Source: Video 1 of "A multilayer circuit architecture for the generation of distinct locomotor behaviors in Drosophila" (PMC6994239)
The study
The authors image body wall muscle activity in Drosophila larvae during forward and backward crawling, reconstruct motor and premotor neurons by electron microscopy, and model the circuit to ask how the same motor neurons and muscles serve both behaviours.

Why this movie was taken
It is part of the muscle imaging during forward locomotion. An intact second-instar larva, gently held between an agarose pad and a cover glass, expresses the calcium sensor GCaMP6f and the reference protein mCherry in body wall muscles (R44H10-LexA driver, whose expression varies between muscles). Single panel, dorsolateral view, anterior to the left; the related figure has dorsal up, but the video caption does not say so. This mounting leaves out the most ventral muscles. Colour shows normalized DF/F from 0 (dark blue) to 1 (yellow); the paper normalizes GCaMP6f to mCherry. Confocal microscope, 10x objective. The printed clock runs from 0.00 to 17.60 s, about 0.2 s per distinct frame (inferred). No scale bar.

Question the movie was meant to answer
During forward locomotion, which of the visible body wall muscles change their calcium signal, and where and when?

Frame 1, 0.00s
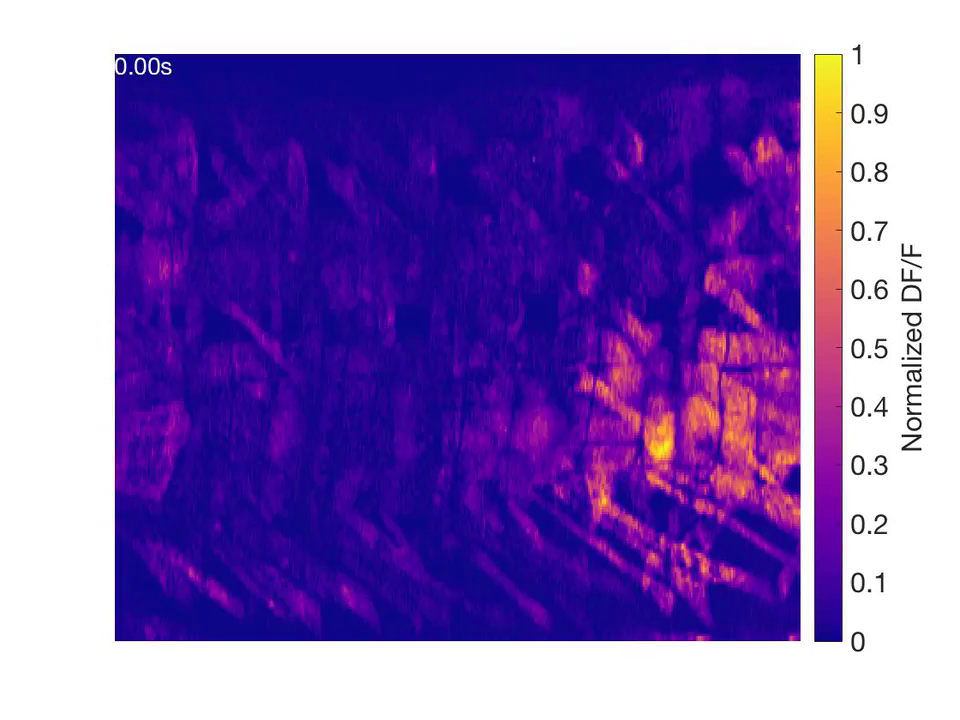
The larval body wall is a segmentally repeated sheet of muscles, each a single multinucleate fibre running longitudinally, obliquely or transversely, with about 30 per abdominal half-segment. Glutamatergic motor neurons in the nerve cord depolarize these fibres, calcium enters and is released from internal stores, and the fibres shorten. In forward crawling, known from other work, contraction travels from tail to head, with neighbouring segments recruited in turn. The experiment asks which muscles join that wave, and in what order. Normalizing GCaMP6f to mCherry helps separate calcium changes from movement and uneven driver expression, although a dim fibre could still be weakly reported rather than silent.

At this moment the posterior segments are strongly active while most of the mid-body is at rest. Several posterior segments have high calcium together, in broad fibres along the flank and in slender oblique fibres toward the presumed ventral side, and one compact muscle near the front of this zone approaches the maximum. Ahead of it the signal falls steeply, with only modest calcium in scattered fibres and the most anterior visible segments. This fits a forward wave that has begun at the tail, but a single frame cannot give its direction; the faint anterior signal may be residue of an earlier wave.

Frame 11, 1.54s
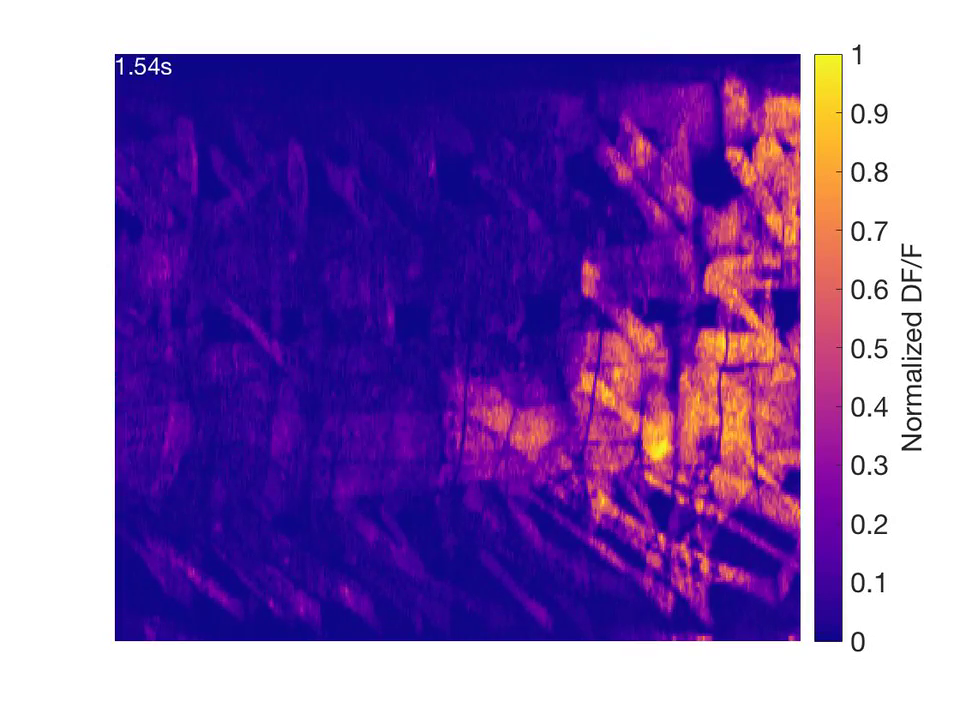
The calcium wave is now spreading toward the head, which settles the direction left open earlier: this is a forward wave. The active posterior segments hold their calcium and gain more, so several segments are active together; slow GCaMP6f decay may add to the overlap. Change is slight for the first 0.7 s or so, then quickens.

Recruitment is uneven around the body wall. In the next segment forward, broad flank fibres toward the presumed ventral side climb to roughly half maximum, while their dorsal neighbours stay near rest. One segment behind, the dorsal obliques brighten only now, after the flank fibres of that segment were already active. Motor neurons to the flank muscles are therefore probably driven first, with dorsal ones following through delayed premotor input, though weak reporter expression could hide early dorsal calcium.

The front segments' faint signal declines, consistent with residue of a previous wave.

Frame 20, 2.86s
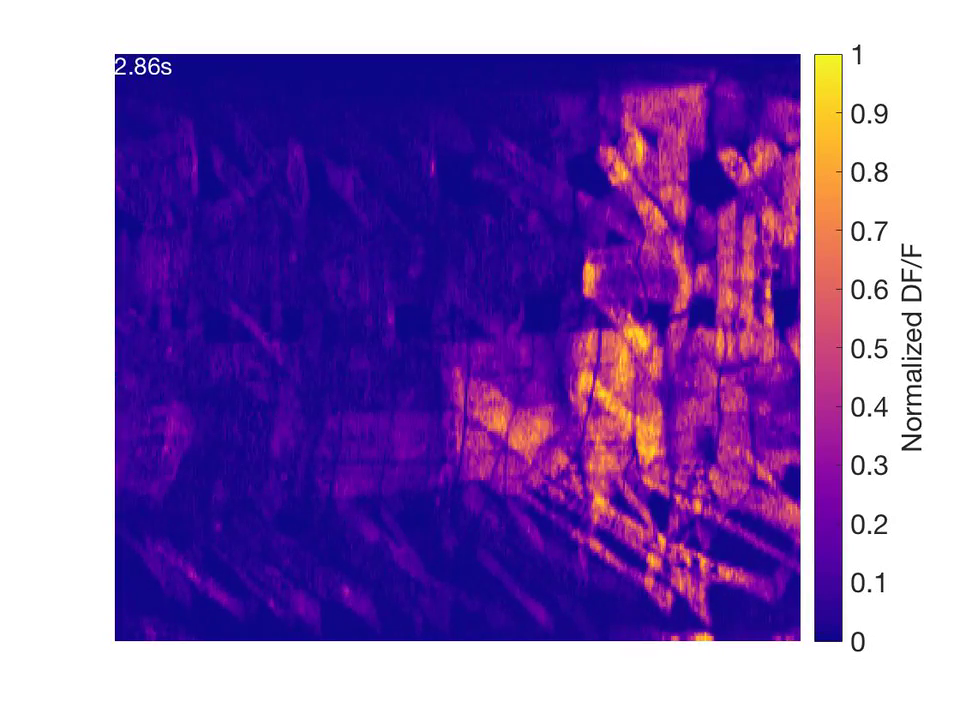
The wave now has a trailing edge: the rearmost visible segments are switching off as the segment ahead reaches its peak. Their flank stays bright until about 1.8 s, then falls from roughly 0.65 to 0.4 in about a second, and their dorsalmost fibres fall further, from about 0.55 to 0.2. Motor drive to them has probably ended, with the sarcoplasmic reticulum pumping calcium back in. Since the signal can fall this fast, slow GCaMP6f decay cannot explain all of the earlier overlap between segments.

Relaxation is also uneven. Transverse fibres between the flank and dorsal groups of the rearmost segments stand out while their neighbours fade. They had risen by about 1.5 s, after the flank, which fits the longitudinal-then-transverse order known from other work on crawling (PMC4980426).

One segment forward, the dorsal obliques and the broad dorsalmost fibres catch up with the flank. Ahead of that, flank fibres rise only slightly, faint signal appears in the next segment's flank, and dorsal muscles stay near rest. This repeats the flank-before-dorsal lag.

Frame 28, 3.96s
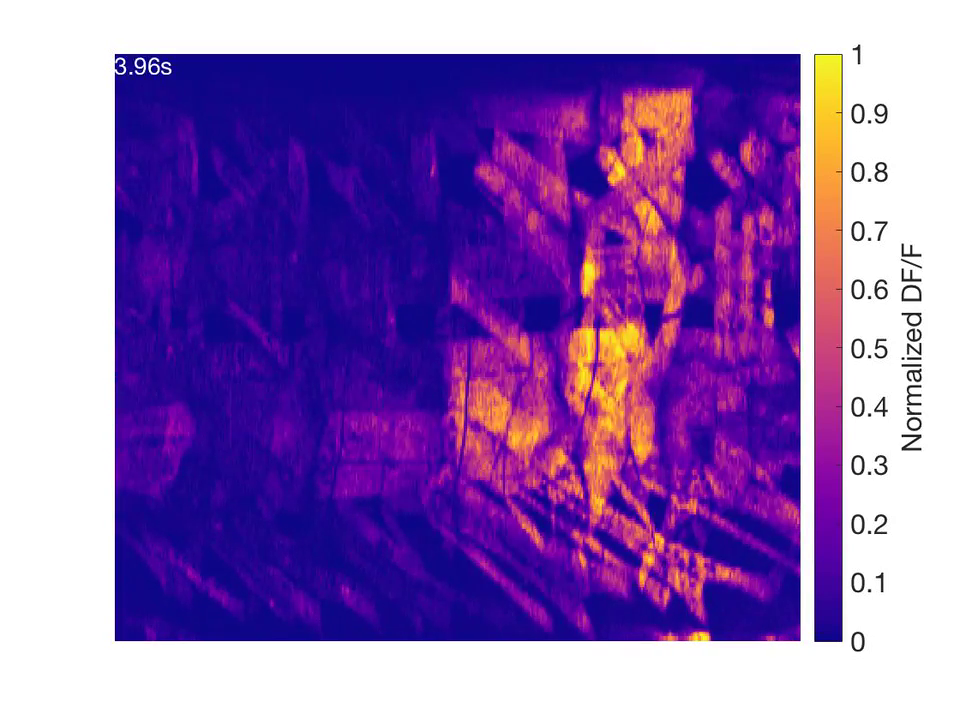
The wave has recruited the dorsal side of the next segment forward, about two seconds after the ventral part of its flank became active. Its dorsal obliques climb from near rest to roughly half maximum, one leading its parallel neighbour by a few tenths of a second, while the dorsalmost fibres, a diagonal fibre just above the flank and slender ventral obliques also brighten. Between flank and dorsal groups a broad band running along the body axis, probably a lateral longitudinal muscle, rises faintly to about 0.2; no separate transverse fibres appear there yet. Premotor inhibition or delayed excitation probably staggers these motor neurons.

The segment behind is at its peak: its flank nears maximum, its dorsal fibres brighten and shorten, so rising calcium accompanies contraction, and its thin transverse fibres start to rise from about 3.1-3.5 s. Rearward, calcium keeps falling, with transverse fibres outlasting the flank.

Ahead of the wave, the next flank rises to about 0.3 along its ventral side while its dorsal muscles rest. The most anterior visible flank also brightens slightly, so residue from an earlier wave may not fully explain its signal.

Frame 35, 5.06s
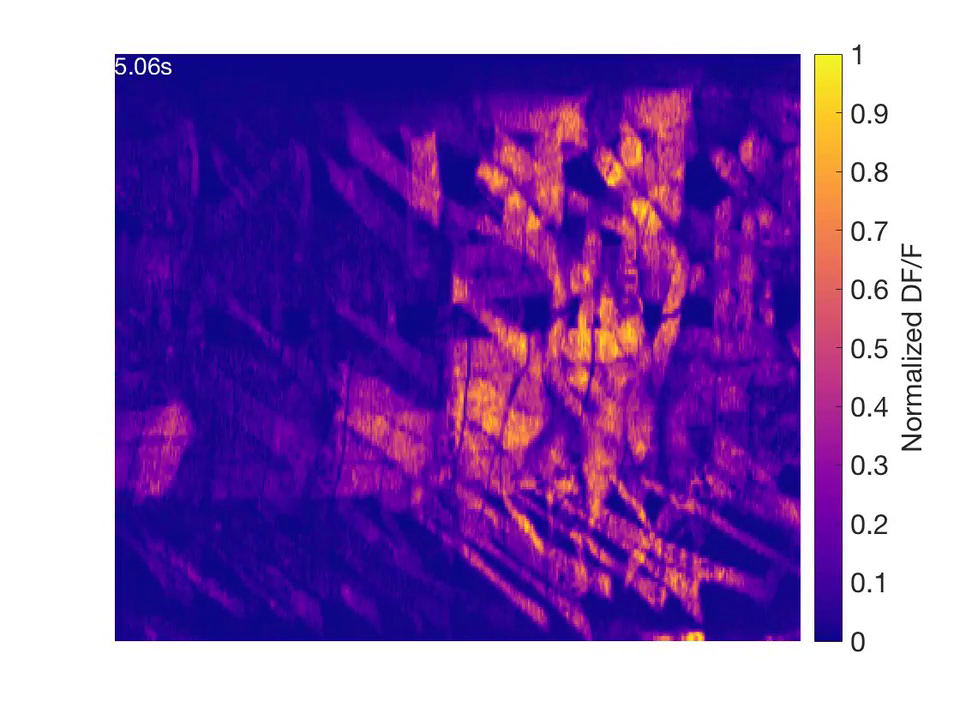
The wave front has moved forward another segment, and it recruits the flank in parts. Ahead of the former peak segments, the ventral part of the flank rises from about 0.3 to nearly 0.5, but the dorsal part of the same flank only reaches about 0.1-0.15. A short dorsal fibre near the segment's rear border follows the ventral flank by only a few tenths of a second, reaching about 0.4 from 4.4 s, while its oblique neighbours lag well behind. Flank-before-dorsal is therefore a rule for particular fibres, not for the whole flank. Since fibres of the same group differ, both motor neuron timing and patchy reporter expression could contribute.

One segment back, the dorsal obliques climb to about 0.6 and shorten, catching up with a flank already on its plateau. Behind that, the former peak segment hands over from flank to transverse fibres: its flank loses calcium from about 4.4 s as upright transverse fibres climb to about 0.6-0.7, and its compact dorsal obliques and curved transverse fibre hold on. Opposite changes in neighbours point to separate motor drive.

The most anterior visible flank also rises to about 0.45 while the segments between stay low, so the front is probably activated separately rather than by this wave's arrival.

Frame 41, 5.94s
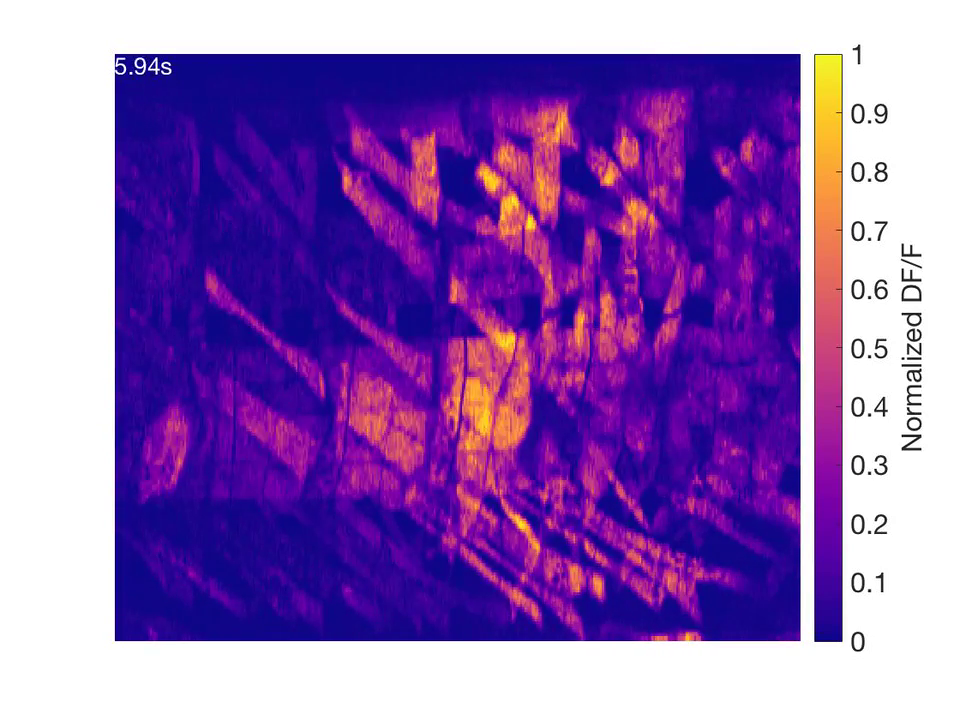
The wave front advances another segment, and the flank again leads the dorsal muscles. Two segments ahead of the peak, flank fibres climb from about 0.15 to nearly 0.4, while their dorsal obliques only reach about 0.15. The slender diagonal fibre just above this flank rises to about 0.45, roughly in step with its counterpart one segment behind. These two fibres probably share an early or overlapping premotor drive, so recruitment is not a strict segment-by-segment relay.

In the segment between, the dorsal obliques reach about 0.45-0.5, narrowing the gap to a flank now near 0.6. The segment behind that peaks: its flank reaches 0.8-0.9 and shortens, and its dorsal obliques near maximum. Further back, the flank falls to about 0.3-0.4 while the dorsal obliques decline later and less, so the offset persists through relaxation.

The most anterior flank holds near 0.4 as its visible active region shortens, probably contraction. The low-calcium gap behind it is closing, but it still rose first.

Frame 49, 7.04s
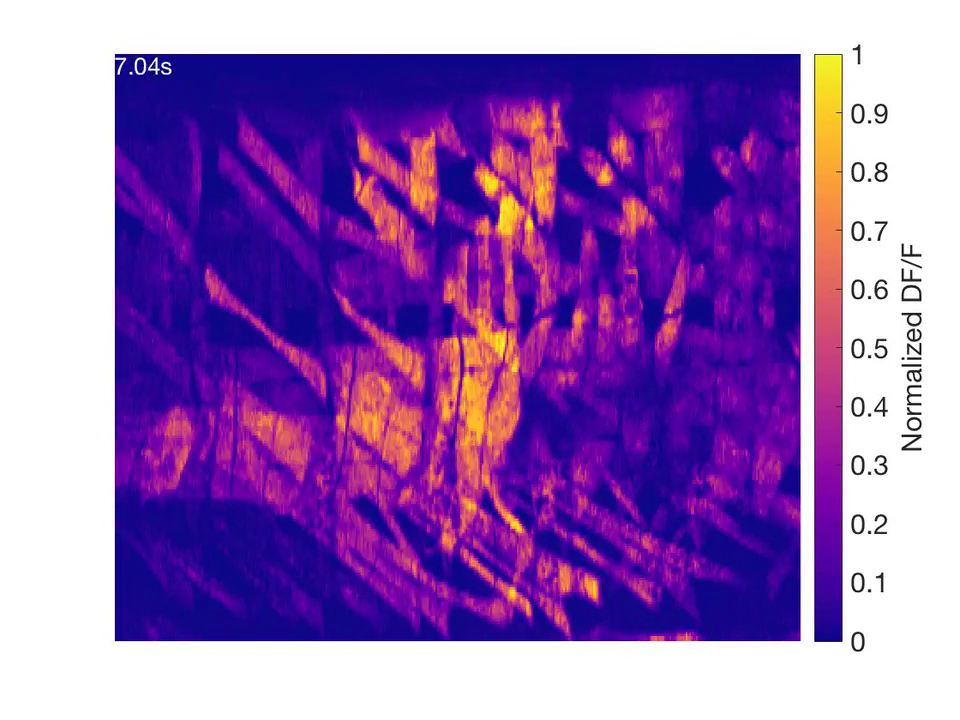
Transverse muscles now join the wave in the peak segment, giving the clearest view so far of their late recruitment. The territory between its flank and dorsal obliques was only weakly active at 5.94 s. One thin transverse fibre rises there by about 6.6 s, and neighbours just anterior follow, reaching roughly 0.5-0.6 by 7 s. The flank has been near its plateau throughout and the dorsal obliques are already near maximum, so weak reporter expression cannot explain the earlier silence. Transverse motor neurons are probably held back by premotor inhibition, as a GABAergic delay line does in other work (PMC4980426), or receive later excitation.

One segment forward, the dorsal obliques climb to about 0.65 and shorten, nearly matching their flank, while their transverse fibres remain silent. Slender ventral obliques there also brighten, to about 0.4. Another segment ahead, the flank reaches about 0.55 and the dorsal obliques about 0.35, repeating the lag. The most anterior dorsal fibres also begin to rise, after their flank.

Behind the peak calcium keeps declining, with one exception: in the rearmost visible segment the ventral flank stops falling near 5.5 s and edges up again, from about 0.13 to 0.2. Its dorsal and transverse fibres do not follow.

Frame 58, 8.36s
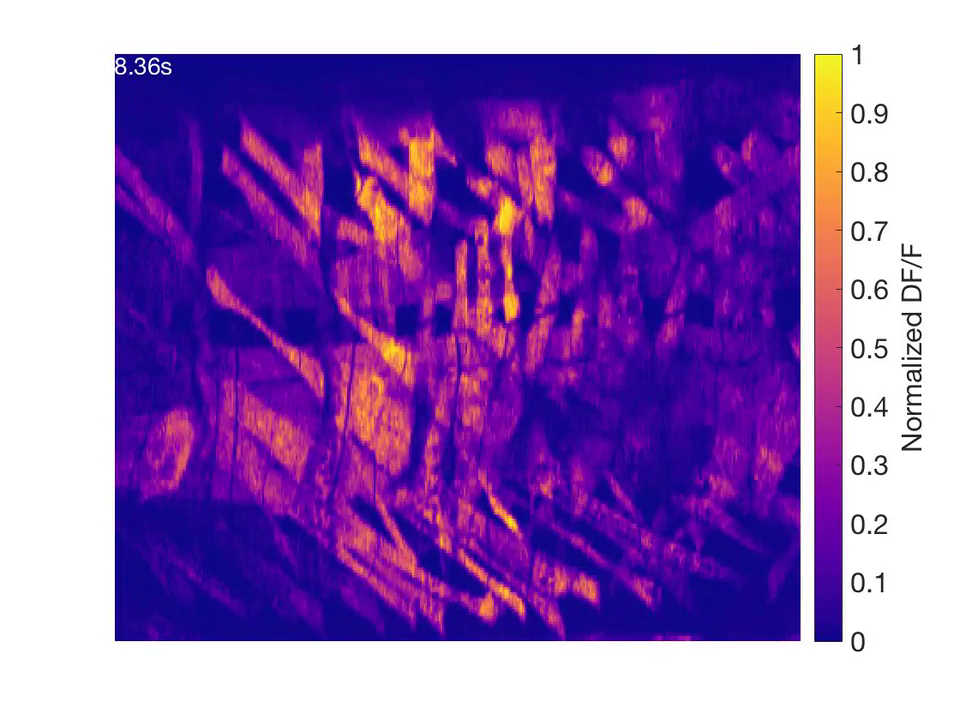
The peak segment is handing over from its flank fibres to its transverse ones. Its flank falls from about 0.8-0.9 to 0.4, rear fibres first, while the transverse fibres hold near 0.6 and the rearmost climbs to about 0.8. The compact dorsal oblique beside them stays bright. Opposite changes in neighbouring muscles cannot come from slow GCaMP6f decay alone, so flank motor drive has probably ended while transverse drive continues. Late transverse tension may help narrow and re-lengthen the segment.

One segment forward, the flank stays on its plateau as the dorsal obliques reach about 0.75. The diagonal fibre above the flank rises to about 0.8 at its rear end, and slender ventral obliques reach about 0.5-0.6. A broad lateral band along the body axis brightens to about 0.25-0.3, probably a longitudinal muscle; the thin transverse fibres crossing it are only starting to show.

Ahead of that, the dorsal obliques reach about 0.5-0.6, joined from about 8.1 s by a short fibre at the rear border. The most anterior flank barely changes, as if waiting for the wave. At the rear, the ventral flank that had relaxed keeps its small second rise, near 0.2-0.3, with no dorsal or transverse partner.

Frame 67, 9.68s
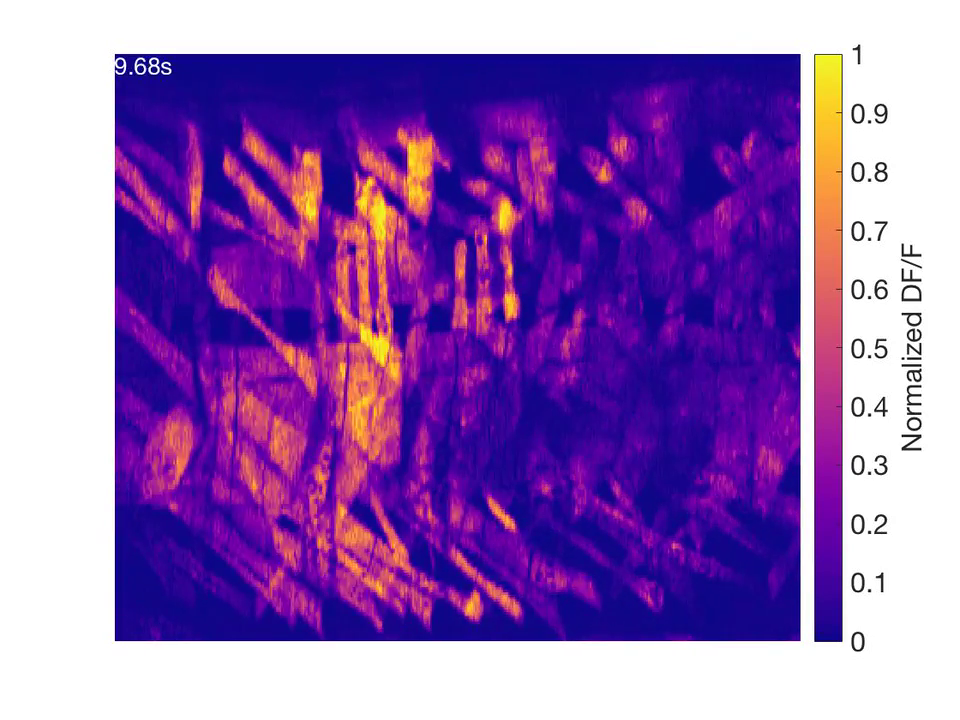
Late transverse recruitment now repeats one segment forward, so it is part of the wave's pattern and not a quirk of a single segment. Three parallel transverse fibres rise almost together to 0.6-0.7, mostly between 8.4 and 9.0 s, roughly 2 s after their counterparts behind. Such a tight group suggests shared premotor input, probably delayed excitation or release from inhibition. Their flank is still climbing to about 0.8 and the diagonal fibre above it nears maximum, so the two groups work together before the flank lets go.

In the segment behind, the transverse fibres persist at about 0.6-0.8 while the flank sinks to about 0.2-0.25, extending the handover seen earlier.

Ahead, the dorsal obliques reach about 0.65-0.8, overtaking a flank near 0.55-0.6, whose dorsal part is weaker still. The broad lateral band there brightens faintly, but separate transverse fibres are not yet active. In the most anterior visible segment, dorsal obliques and a slender upright dorsal fibre reach about 0.55-0.6, after the rear flank patch but while the dorsal part of that flank is still near rest.

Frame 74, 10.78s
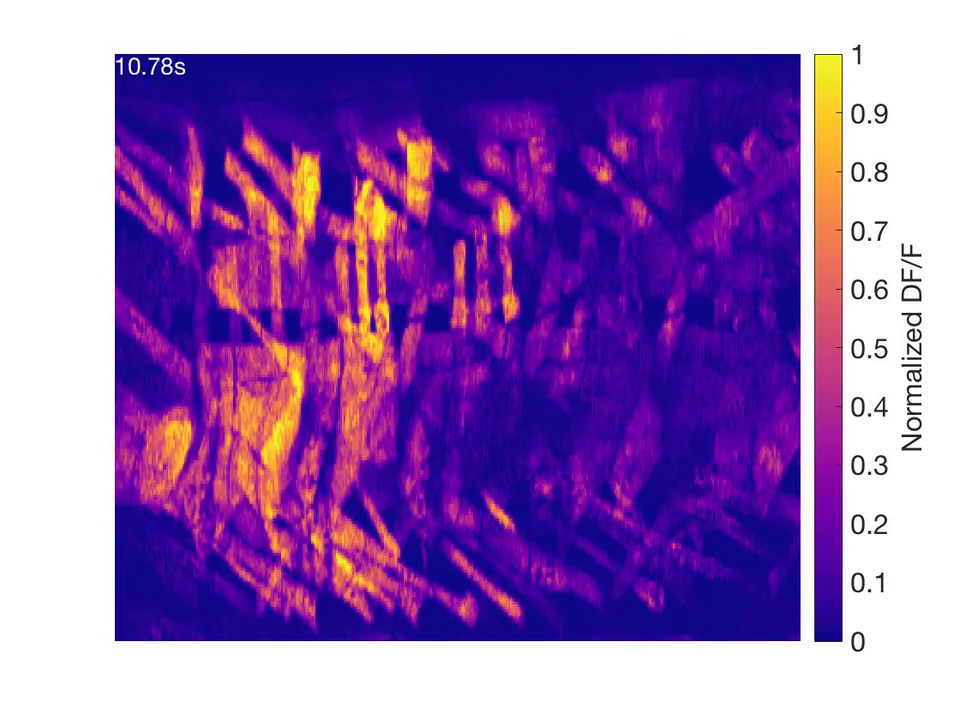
The contraction peak moves one segment forward, with the flank-to-transverse handover repeating behind it. The new peak segment's flank climbs from about 0.55 to 0.7-0.95, highest along its rear margin, and narrows along the body axis as it contracts. The rear end of its diagonal fibre also nears maximum. One transverse fibre there emerges around 10.3 s and reaches about 0.6, while its neighbours stay fainter. This late recruitment follows the previous one by about 2 s, so the delay travels with the wave.

In the segment behind, the flank falls from about 0.8 to 0.5-0.6, rear part first, while two transverse fibres climb to about 0.9. Flank motor drive is probably waning as transverse drive persists. Farther back, the transverse fibres begin a slow decline. One segment ahead of the rearmost, a leaf-shaped rear flank fibre that had gone quiet starts to brighten again, from about 0.12 to 0.2, echoing the earlier second rise at the rear.

A compact rear patch of the most anterior flank, which had plateaued, rises to about 0.8-0.9 almost in step with the peak segment, while the rest of that flank lags. Its early activity was separate, but this second rise probably reflects wave drive shared across neighbouring segments.

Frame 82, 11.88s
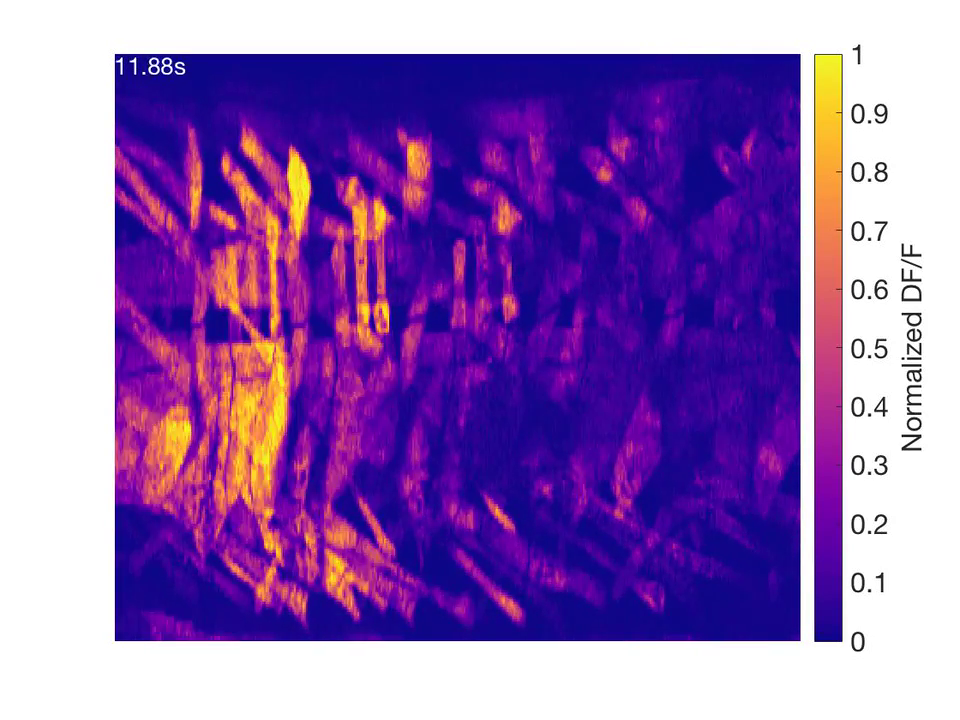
The wave's peak now fills the forward segment that took over last time, and its transverse fibres join while the flank is still strengthening. High calcium spreads from the flank's rear margin across most of the fibres, reaching about 0.8-1, as the flank narrows further along the body axis. Beside it, the leading transverse fibre climbs from about 0.6 to 0.8-0.9 and its fainter neighbours reach about 0.6-0.7. Flank and transverse motor drive therefore overlap before the handover, as in the segment behind.

That segment is now relaxing. Its flank falls steadily to about 0.35-0.4, and its dorsal obliques and transverse fibres start to slip from near maximum to about 0.75-0.8, so the later-recruited muscles again let go last. Motor drive to them is probably waning too. Well behind, the leaf-shaped rear flank fibre completes its second rise at about 0.25-0.3, roughly 7 s after that segment's transverse fibres joined; the rearmost flank is fading again.

In the most anterior visible segment, the flank rear patch stays high, the dorsal obliques edge up, and the broad lateral band rises faintly to about 0.2. No thin transverse fibres are active there yet.

